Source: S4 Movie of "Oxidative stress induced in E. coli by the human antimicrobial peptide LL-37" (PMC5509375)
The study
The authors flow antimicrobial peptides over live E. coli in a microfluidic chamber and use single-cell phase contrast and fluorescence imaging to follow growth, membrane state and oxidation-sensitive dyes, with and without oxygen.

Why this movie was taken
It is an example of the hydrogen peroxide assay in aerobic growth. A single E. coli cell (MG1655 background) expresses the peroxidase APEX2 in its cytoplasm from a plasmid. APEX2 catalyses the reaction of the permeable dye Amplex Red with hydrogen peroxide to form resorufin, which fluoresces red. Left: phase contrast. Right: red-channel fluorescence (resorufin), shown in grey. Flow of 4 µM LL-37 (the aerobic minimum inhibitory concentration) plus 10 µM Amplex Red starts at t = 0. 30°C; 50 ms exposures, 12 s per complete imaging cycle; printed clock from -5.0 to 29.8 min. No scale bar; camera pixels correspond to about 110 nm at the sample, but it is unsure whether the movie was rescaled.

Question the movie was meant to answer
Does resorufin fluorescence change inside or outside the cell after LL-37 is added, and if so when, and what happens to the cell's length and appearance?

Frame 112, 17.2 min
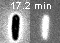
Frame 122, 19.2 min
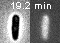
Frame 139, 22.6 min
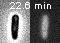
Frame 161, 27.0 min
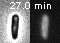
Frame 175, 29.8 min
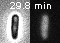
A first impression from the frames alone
The pale core with a dark rim could mean a denser cell, through phase-contrast reversal, and not a cell losing mass. Seen: lighter patches appear from about 15 min and extend along the axis while the rod shortens and narrows and its edge stays dark; the narrower opposite end stays darkest. By eye the halo outside does not weaken and looks wider late on. Established: phase-contrast darkness does not fall indefinitely with optical path; past a minimum set by the phase ring, thicker or denser material gets lighter again. Inference: shrinkage without lysis concentrates the contents, and other work reports tens of millimolar LL-37 inside permeabilised cells, which would add dry mass. Reversal would begin where the optical path is longest, giving a pale axis and dark rim. The notes assume the opposite, loss or rearrangement of mass. Display clipping and focus drift also remain possible.

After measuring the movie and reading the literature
Pale core after peptide attack may mean densification
In all three E. coli cells filmed in phase contrast, the inside turned pale after the human peptide LL-37 was added, and in the one cell whose halo can be read the halo grew stronger, which fits a denser cell better than an emptied one but does not prove it.

A growing E. coli cell is dark in phase contrast because it is denser than the medium. When a peptide kills it and its middle turns pale, the natural reading is that contents leaked out. The first reader proposed the reverse: the cell becomes so dense that it passes the darkest point of the phase-contrast scale and brightens again, first along the thick axis. The tests that would decide, quantitative phase or raw unclipped frames with a focal stack, cannot be run here.

The pale core is real and appears in 3 of 3 cells filmed in phase contrast. In the main movie the core rises from 0 to about 98 grey levels between 14 and 30 min, with the rim near 45 and the edge still sharp. But nearly the whole live cell is shown at 0 and much of the halo at 255, so onset is a display threshold. Against a drifting background the outer halo goes from 23 to 30%; the inner halo is too clipped to use.

Only 1 of 3 cells, S2, has a readable halo. As its core goes from black to pale and it loses about 16% of its area, the halo strengthens from 75 to 89% (near) and 49 to 62% (further out), while background changes 3%. The CellROX signal falls at the same time. S1's clipped halo does not support this: near halo falls from 73 to 64%, mid halo is flat.

I simulated phase contrast of a rod under 27 optical settings. Losing mass cut the halo to about 0.5-0.8. Moving mass outward kept the halo without brightening the axis enough. Only shrinkage with mass conserved (9/27) or gained (19/27 and 24/27) gave paler axis, darker rim and stronger halo together. The fit is not clean. S2's halo rise of 1.2-1.3 suggests conserved or slightly gained mass, yet its axis is brighter than the model gives for that, and its rim brightens where the model darkens it. In the main cell, resorufin appears about 9 min before visible paling. I therefore favour densification at about 55%; net mass gain is inference.

The source paper shows paling in Fig 1A and attributes shrinkage to osmolyte loss, without discussing the core in the passages read; S7 Fig was not opened. The nearest known result is refractive-index tomography of E. coli made smaller and denser by melittin. The same group estimated about 10^8 LL-37 copies per cell but also loss of small proteins. What is new is the contrast-reversal reading for LL-37, resting on one cell's halo.

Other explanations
1. Rearrangement with mass conserved (flocculation, peripheral material, low-index nucleoid): ~15%. For: keeps the halo (1.18), axis paler than rim in 24/27; LL-37 aggregates ribosomes; nucleoids look pale; paling is patchy. Against: 0/27 settings brighten the axis by >0.1.
2. Mass loss with a dense shell: ~15%. For: pale axis, dark rim in 27/27 and axis brighter in 24/27; leakage is documented. Against: halo ratio 0.61, S2 went up; labelled LL-37 is uniform and DNA-ribosome segregation falls.
3. Uniform mass loss: ~7%. For: rim brightening, S1 near-halo fall, leakage. Against: axis never paler than rim at -60% (0/27); halo 0.48.
4. Display, lamp or focus: ~8%. For: clipping and background drift are real. Against: S2 background moved ~3% while the core gained ~90 levels; defocus 0/27. Clipping does set the apparent onset.

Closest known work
NEAREST: PMC10460844 (opened): refractive-index tomography of live E. coli; melittin and a lytic peptoid lower volume and raise mean index, buforin-II lowers it. Left as new: LL-37, and reading the pale core in ordinary phase-contrast movies as reversal, with a halo measurement in one cell.
PMC6338858 (opened): same group and peptide; ~10^8 copies (~90 mM) per cell, rigid cytoplasm, shrinkage, loss of small proteins; no density reading in passages seen.
PMC5711933 (opened): LL-37 alters E. coli interiors in thin-section EM and aggregates isolated ribosomes; rearrangement, not net density.
PMC8055701 (opened): antibiotic cytoplasmic condensation; phase-light regions are enlarged periplasm and condensed cytoplasm gets darker, the opposite reading.
PMC11205073 (opened): low-index nucleoid; 'phase reversal' by raising the medium's index, not the cell's.

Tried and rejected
Halo over distance-defined far background: unreliable, that region lies in the halo; it gave main 46 to 44% and S1 37 to 32% (no rise or a fall) and S2 53-60 to 73%; replaced by fixed corners. Threshold-only masks broke up in S1; replaced by closed, filled masks. Near-halo size in main and S1: clipped late on. True axis-to-background ratio: black level unknown. Pre-event darkening, which reversal predicts: not testable, pixels at 0. S5 has no phase panel; S3 not analysed (fluorescence only by caption).

